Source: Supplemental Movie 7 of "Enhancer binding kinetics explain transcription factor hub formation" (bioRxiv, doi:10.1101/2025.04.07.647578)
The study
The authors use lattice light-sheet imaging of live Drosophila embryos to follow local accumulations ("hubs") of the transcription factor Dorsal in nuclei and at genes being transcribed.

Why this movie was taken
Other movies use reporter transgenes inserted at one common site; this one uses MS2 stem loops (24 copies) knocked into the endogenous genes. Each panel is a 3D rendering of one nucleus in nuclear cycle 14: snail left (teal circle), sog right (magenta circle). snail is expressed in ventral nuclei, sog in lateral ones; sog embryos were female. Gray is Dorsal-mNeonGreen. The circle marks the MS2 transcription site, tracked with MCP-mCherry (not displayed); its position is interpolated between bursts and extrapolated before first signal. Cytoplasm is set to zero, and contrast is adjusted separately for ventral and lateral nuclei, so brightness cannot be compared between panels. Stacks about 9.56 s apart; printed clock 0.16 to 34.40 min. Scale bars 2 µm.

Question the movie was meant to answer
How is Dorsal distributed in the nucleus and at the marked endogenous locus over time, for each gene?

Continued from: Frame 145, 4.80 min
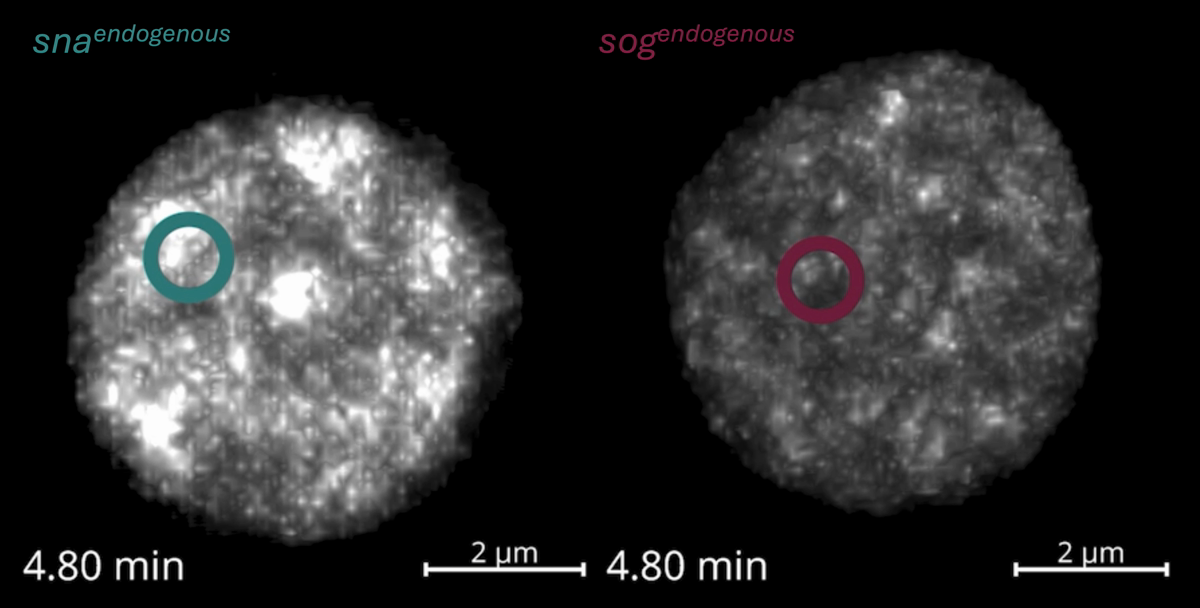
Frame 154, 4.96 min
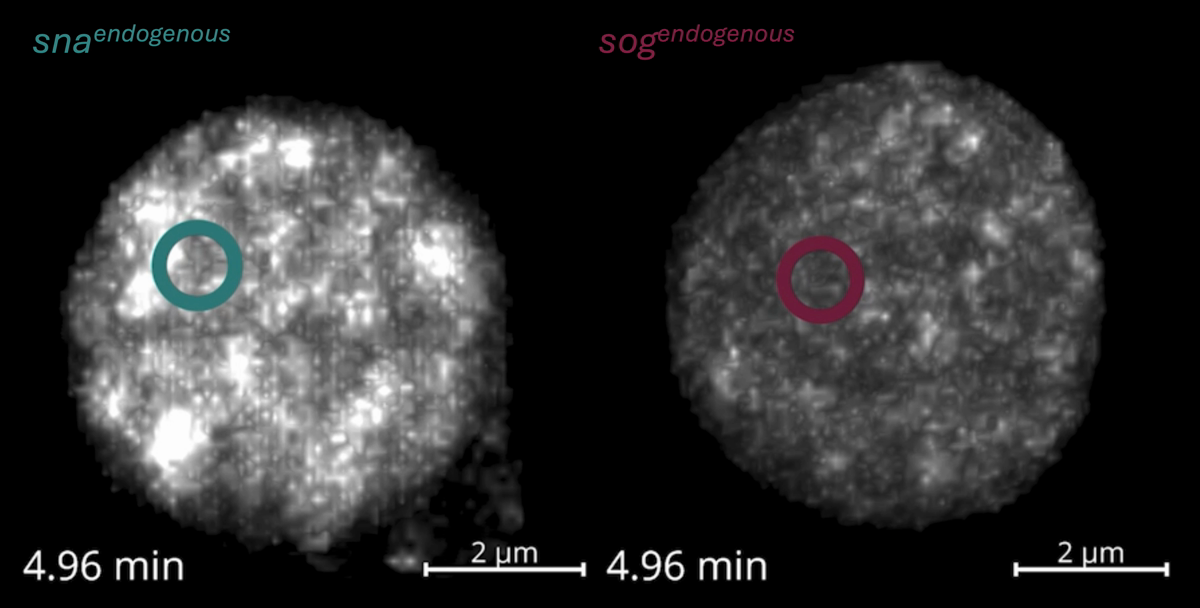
The ventral nucleus loses its most conspicuous Dorsal accumulation within one stack. The compact central one at 4.80 min is gone by 4.96, leaving smaller, scattered spots, much as the interior accumulation did at 2.24 min. The one at the upper edge also breaks up, while Dorsal becomes denser at the far edge. By contrast, the accumulation near the lower margin persists, displaced about 0.25 µm. Probably Dorsal exchanges rapidly at interior sites and is kept or replenished at some peripheral ones, though a cluster could also have moved in depth.

Snail keeps dense Dorsal nearby, but less within the marker: only its outer rim remains dense, continuous with patches between snail and the nuclear edge. The marker itself shifts about 0.15 µm inward, so Dorsal may have left snail or the marker may have slid off a neighbouring patch.

In the lateral nucleus, the cluster near the upper margin disperses and a weaker one appears at the opposite edge. Sog stays still and Dorsal-poor, with no hub.

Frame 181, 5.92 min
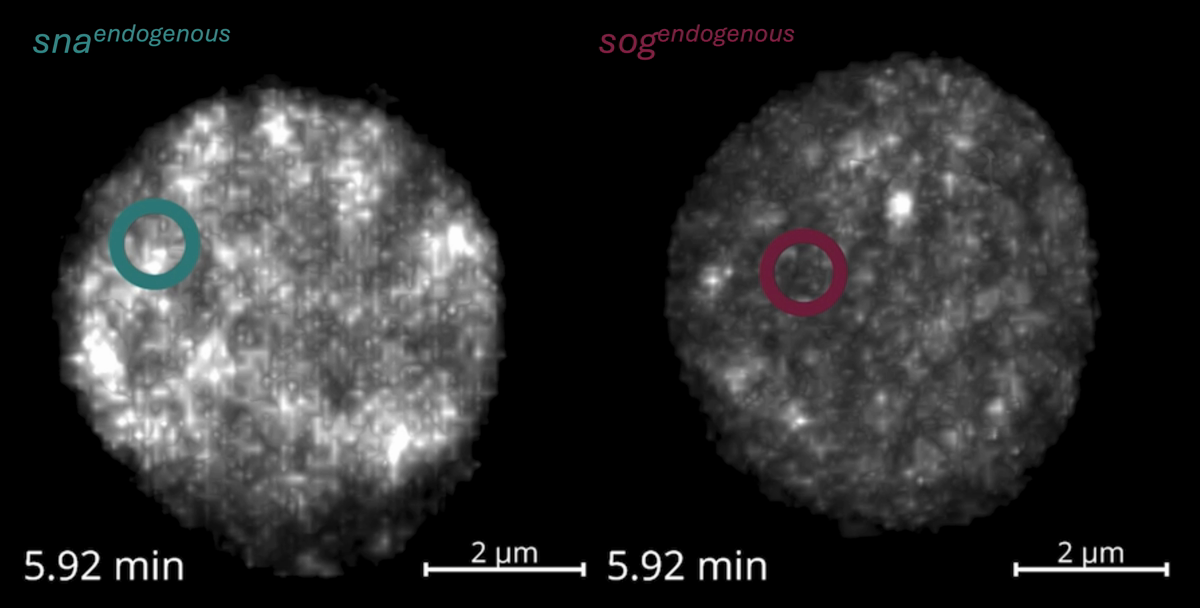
The ventral nucleus now holds a sustained Dorsal hub at snail, the clearest so far. Dorsal builds up in the marker at 5.12 min, fills most of it by 5.28 and stays dense through 5.76, at least four stacks (about half a minute). The marker drifts roughly 0.5 µm toward the nuclear edge between 5.12 and 5.60 min, and the accumulation travels with it while the nucleus barely shifts. A neighbouring patch crossed by chance is therefore less likely than before; Dorsal is probably held on or around snail chromatin by repeated binding. By 5.92 min only a small dense remnant remains, as the marker steps about 0.45 µm, so the hub may have dispersed or the position may be less certain. Whether snail is transcribing is not shown.

Elsewhere, edge accumulations reshape, and one below snail persists from 5.76 to 5.92.

In the lateral nucleus, a compact cluster appears at 5.60 min, loosens, then re-forms in the same place, about 1.5 µm from sog. Sog itself has only faint Dorsal and no sustained hub.

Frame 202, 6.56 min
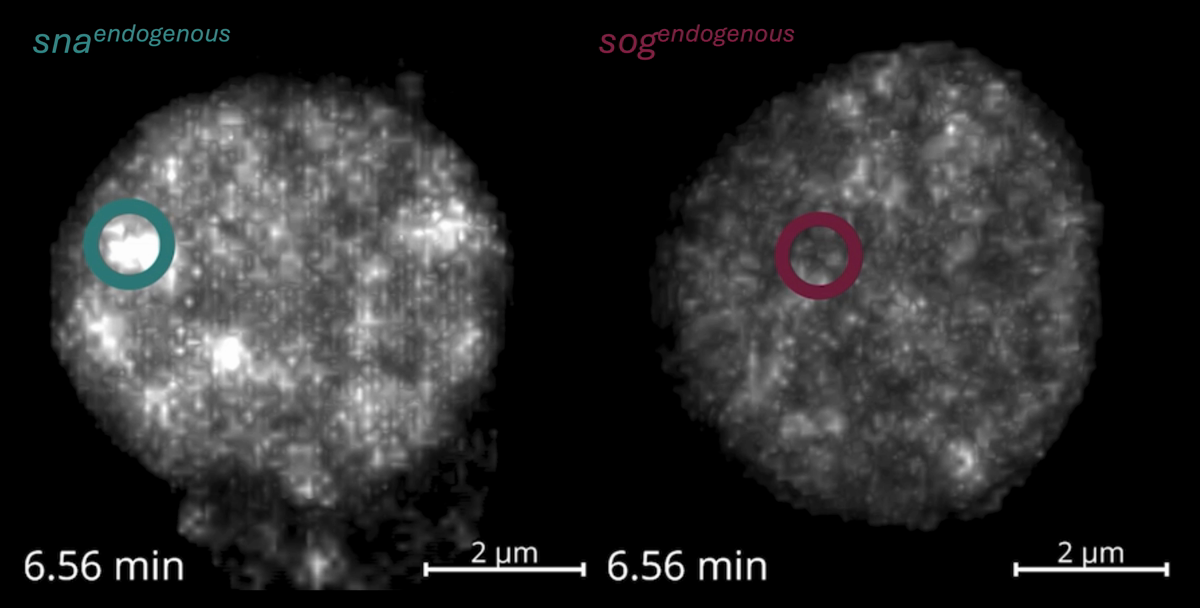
The ventral nucleus rebuilds the Dorsal hub at snail, so the loss at 5.92 min was only a brief weakening or a position error. Dorsal packs the marker's outer half by 6.08 min, most of it by 6.24, and stays dense at 6.40 and 6.56, when it forms one of the nucleus's brightest accumulations. The marker steps about 0.3 µm one way and then back, partly with nuclear motion, and the hub goes with it. That strengthens the case for Dorsal held at or close to snail chromatin, probably by repeated binding and replenishment of mobile molecules. MCP is not shown, so any link to bursting remains open.

Other accumulations behave differently: the edge patch below snail loosens, condenses strongly by 6.40 min, then weakens, while an interior one becomes compact about 1.8 µm away. Large accumulations are therefore not unique to snail.

In the lateral nucleus, the bright cluster persists through 6.24 min, when it lies about 1 µm from sog, then is gone by 6.40. Sog gains only faint spots by 6.56, with no comparable hub.

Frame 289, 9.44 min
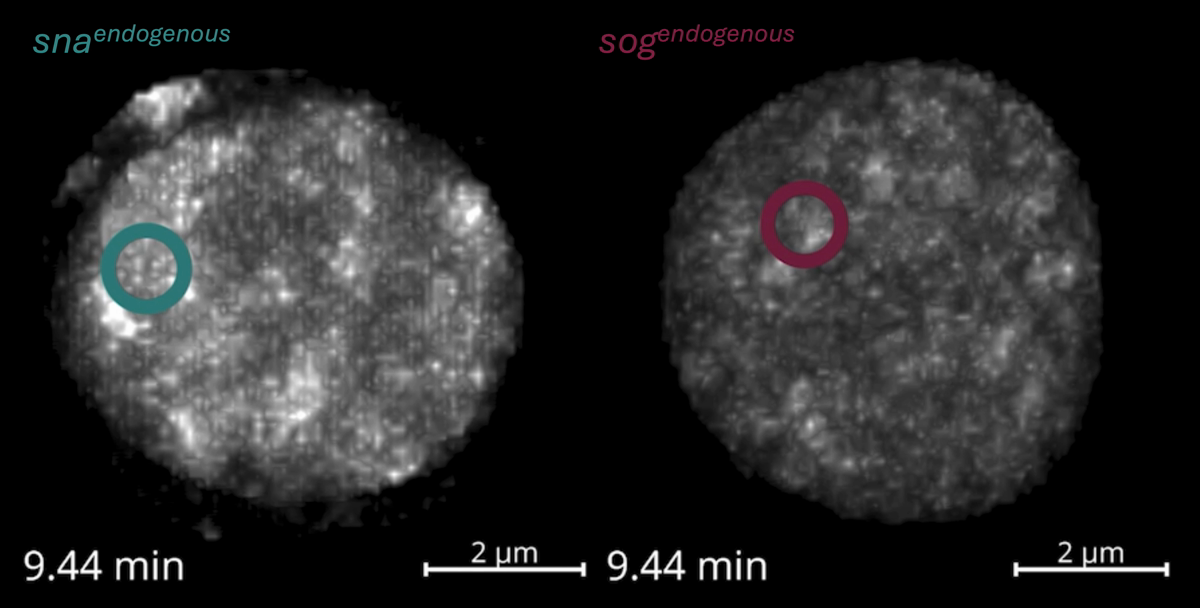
The ventral nucleus keeps Dorsal enriched at snail, but in pulses that become looser. The dense hub of 6.56 min is still present at 6.88, is diffuse at 7.04 while a strong streak stands about 1 µm away, and is dense again at 7.20. It drops close to the nuclear average at 7.36, then rebuilds to nearly twice the typical level by 7.68. From 8.00 min Dorsal is more moderate, about 1.3 to 1.6 times typical, as small spots within the marker or patches along its rim, with the densest patch just outside at 9.44. Snail stays near the same edge throughout, so Dorsal probably binds and leaves this neighbourhood repeatedly, with lapses of only a stack or two, and tracking error may add to the offsets. Elsewhere, large interior accumulations give way to finer texture by 7.52 min, re-form at 8.00, then weaken again.

In the lateral nucleus, sog moves about 1 µm toward the margin by 8.00 min, then its marker slides steadily, so the position may be interpolated. Along this path Dorsal is raised in several stacks from 8.32 min, and forms a compact cluster inside the marker at 8.96. It lapses at 9.12 and returns in broader form at 9.44, about 1.5 times typical. This is the strongest contact at sog so far, brief and intermittent rather than a sustained hub.

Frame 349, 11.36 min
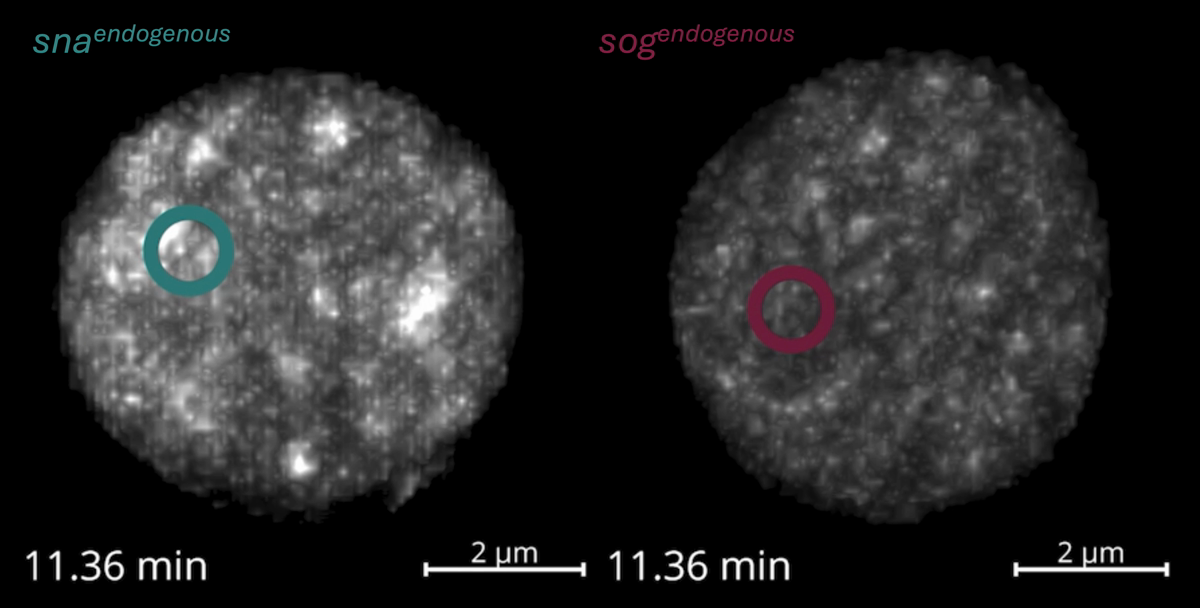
The ventral nucleus keeps Dorsal above most of the nucleus at snail throughout, and then condenses it. From 9.60 to 10.56 min the enrichment is moderate, about 1.3 to 1.4 times the typical level, and diffuse apart from a small bright spot at 10.40; the brightest nearby patch lies toward the nuclear edge at 10.56. Dorsal then builds to about 1.8 times typical by 11.04 to 11.20 min, continuous with a patch just outside, and by 11.36 is dense mainly along the outer side. Snail meanwhile drifts about 0.5 µm inward and the enrichment goes with it. A lasting neighbourhood of Dorsal that tightens and loosens, probably through repeated binding, fits better than chance overlap. Other large accumulations form on the far side, about 3 µm away, so such clusters still are not unique to snail.

In the lateral nucleus, sog loses its compact cluster but not all its Dorsal: signal stays modestly raised, about 1.2 to 1.3 times typical, in most stacks from 9.60 to 11.20 min, as fine spots. The marker moves at a steady rate until 10.88, so its position is probably interpolated and the enrichment may belong to the surrounding region. Sog then shifts about 0.7 µm by 11.36 and the signal returns to the nuclear average.

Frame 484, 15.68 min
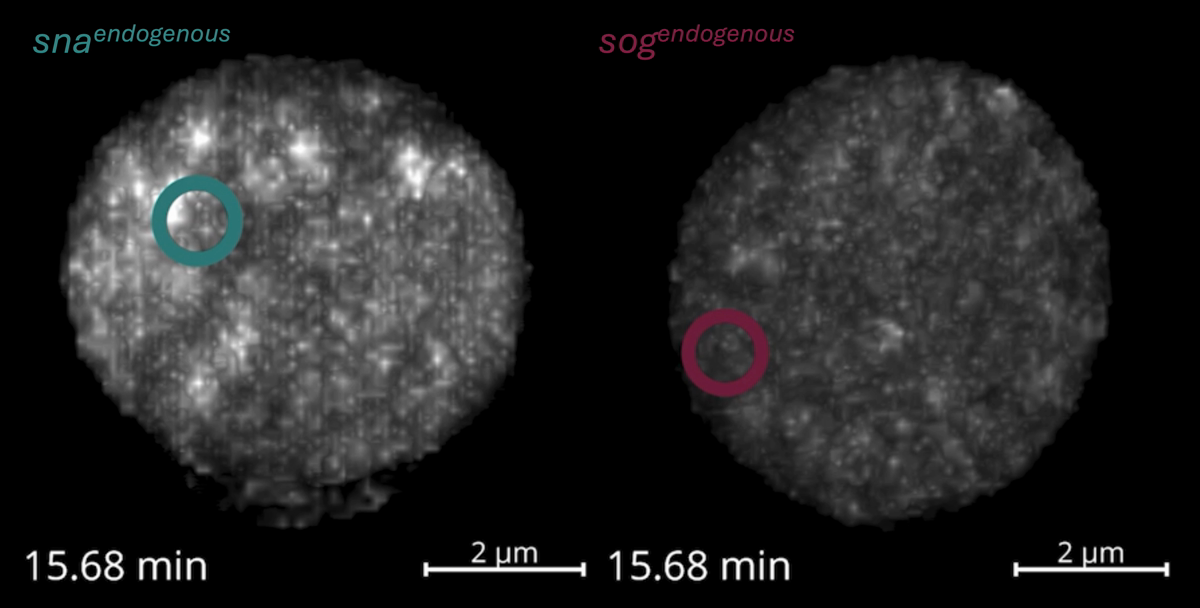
The ventral nucleus keeps Dorsal at snail almost continuously, in pulses. Dense Dorsal covers the marker's outer side at 11.84 to 12.00 min, thins by 12.48, returns at 12.64, thins again at 13.12, then fills most of the marker at 13.44 to 13.60, about twice the typical nuclear level. By 14.08 only moderate, diffuse signal remains, although the marker has moved just 0.2 µm or so, and a compact cluster stands about 0.9 µm away toward the margin. Either the hub dispersed, or snail's position missed it. Dense Dorsal returns at 14.72 to 14.88, weakens by 15.20, and is confined to the outer edge at 15.68. Each thin spell lasts only about two stacks and rarely falls to the nuclear average, so Dorsal is probably replenished at or near snail within tens of seconds. Far-side accumulations also disperse and return near the same region, then vanish by 15.68 as others form elsewhere along the edge. The nuclear outline is steady, but growth may continue in depth: in a side view of a sog-marked cycle-14 nucleus from this study, the nucleus lengthens from about 3.5 to 8.5 µm in 14 min at near-constant width.

In the lateral nucleus, sog holds modestly raised Dorsal, about 1.2 to 1.3 times typical, at 13.28 to 13.76 min, as fine spots rather than a compact hub. Dorsal is finer and more even by 15.68, when sog has shifted about 1.3 µm to the margin and holds only faint signal.

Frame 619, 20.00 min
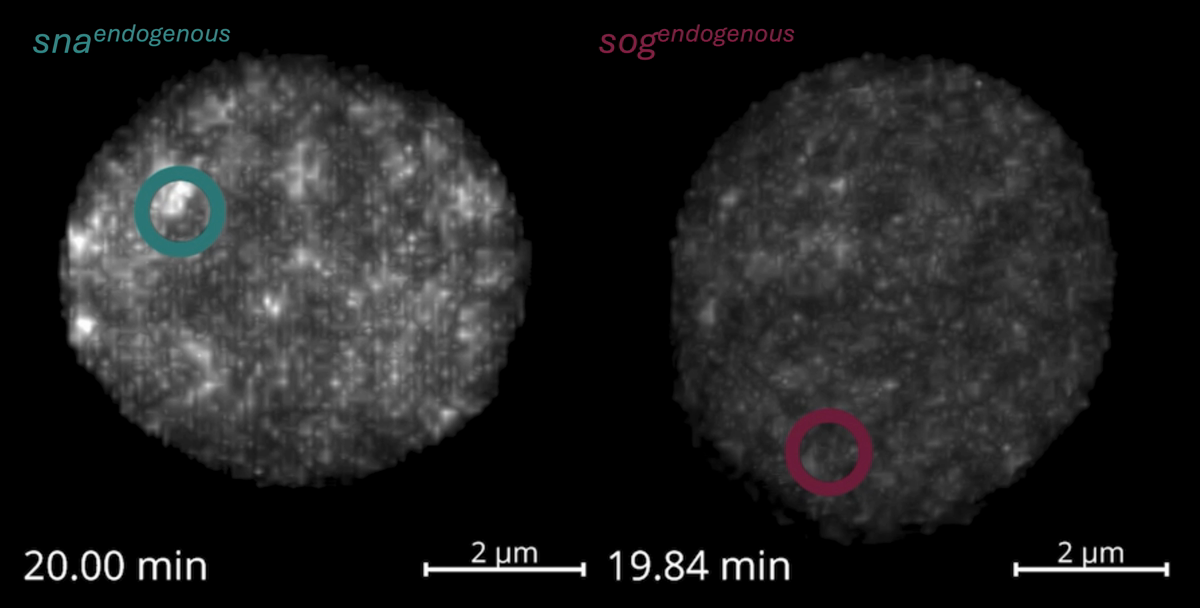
The ventral nucleus holds its longest dense Dorsal hub at snail in this interval. From 16.00 to 17.44 min, ten stacks in a row, the marked position is among the densest in the nucleus, at about 1.4 to 2 times the typical level, first over the outer side and continuous with a patch toward the margin, then across most of the marker. It thins briefly at 17.60, shows a streak at 17.76, condenses again at 18.40 to 18.56, weakens at 18.88 to 19.04, and is dense once more from 19.20 to 20.00. Snail wanders over roughly 1 µm and the enrichment goes with it, so the hub probably persists while its density and shape change, through repeated binding and replacement of Dorsal molecules. Its often off-centre position leaves room for tracking error or adjoining chromatin.

Elsewhere the turnover is greater: one set of edge accumulations disperses, a central one appears around 18.56 and fades, and two compact ones mark the margin by 20.00.

In the lateral nucleus, sog drifts about 1.9 µm near the margin, partly interpolated perhaps. Dorsal rises there at 18.24 to 18.56 min, up to about 1.3 times typical, then fades, so contact is brief. A bright cluster at 19.20, about 3 µm away, is gone by 19.84, so this nucleus can form clusters, but none is retained at sog.

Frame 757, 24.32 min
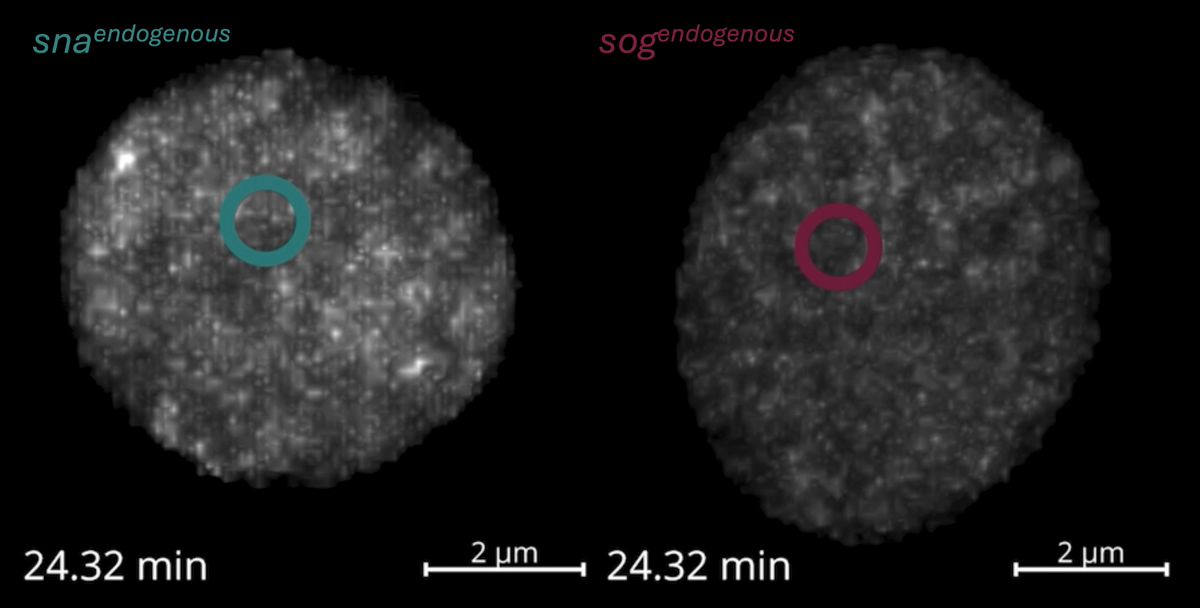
The ventral nucleus loses its long Dorsal enrichment at snail and passes to weak, partial contact. The hub peaks at 20.64 min, when Dorsal fills most of the marker at more than twice the typical level, and falls almost to the average one stack later. It re-forms at 21.28 and again at 21.92 to 22.08 min, while snail moves about 1.2 µm toward the interior by 22.24. From then on the marker stays near the nuclear average, with a Dorsal patch at one side at 22.24, 23.52 and 24.16 and none visible at 22.88 or 24.32. Probably binding at snail has become less frequent or less clustered, though an interpolated position during a silent spell could miss the locus.

A dense accumulation at the nearby nuclear margin, already there at 20.16 min and brightest around 21.1 to 21.6, recurs in most stacks through 24.16 while shifting about 1 µm along the edge. Dorsal can thus also be held for minutes at chromatin away from the marked gene.

In the lateral nucleus, sog drifts smoothly about 2.5 µm from the margin toward the interior, probably interpolated. Apart from a single bright spot at 20.48 it holds only faint Dorsal and no hub.

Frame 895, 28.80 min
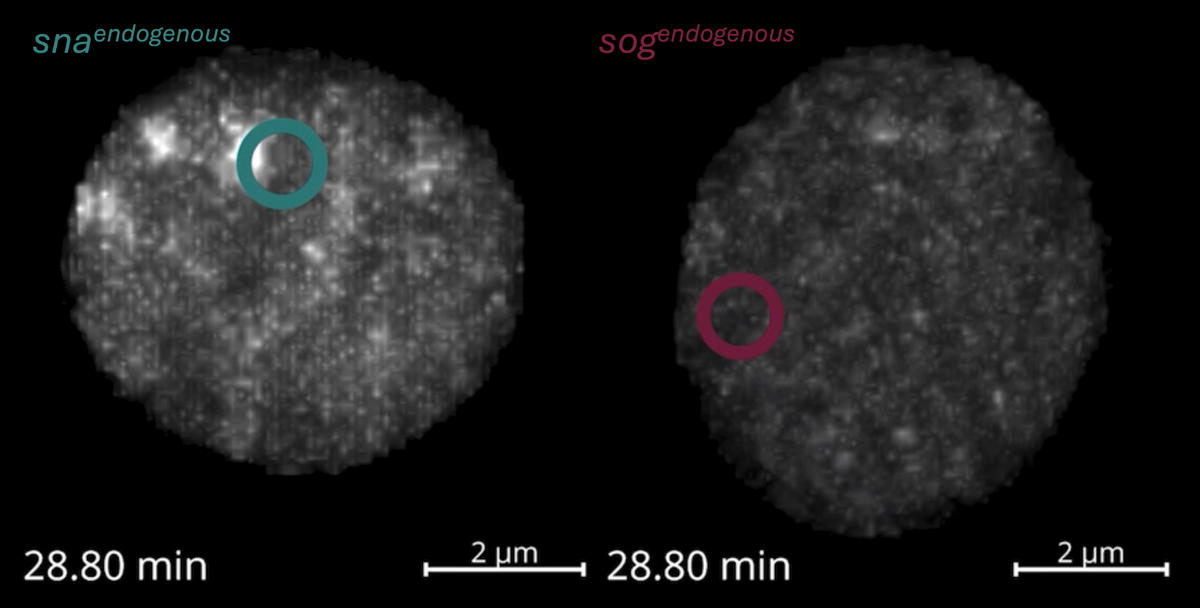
The ventral nucleus again forms Dorsal accumulations at snail, but each is brief. A compact Dorsal cluster appears inside the marker at 25.12 min, after the marker has wandered up to about 0.5 µm and come back. By 25.60 to 25.76 the marker is mostly Dorsal-poor with a cluster at or beyond its rim. From 25.28 to 27.84 min the marker stays within about 0.1 µm, less than its usual movement, so its position is probably interpolated through a silent spell. Even so, dense clusters fill part of it at 26.40, 26.72 and 27.04 min, about 1.5 to 1.6 times the typical level, with weaker signal in the stacks between. Dorsal is therefore renewed near this position within about 20 s, whether or not snail is transcribing, and marker motion cannot explain it; chromatin movement could. Signal then fades by 27.68, and at 28.80 a dense accumulation covers the marker's outer side and extends beyond it as snail shifts about 0.3 µm toward the margin.

Dorsal also keeps returning to the nearby nuclear edge, spreading into a band at 26.56 min and condensing into two dense patches by 28.80, supporting favoured regions beyond snail.

In the lateral nucleus, sog's position jumps about 1.7 µm at 25.28 min, too far for ordinary chromatin motion, and reaches the margin by 26.56. It gains small spots around 27.52 to 27.84 but no hub.

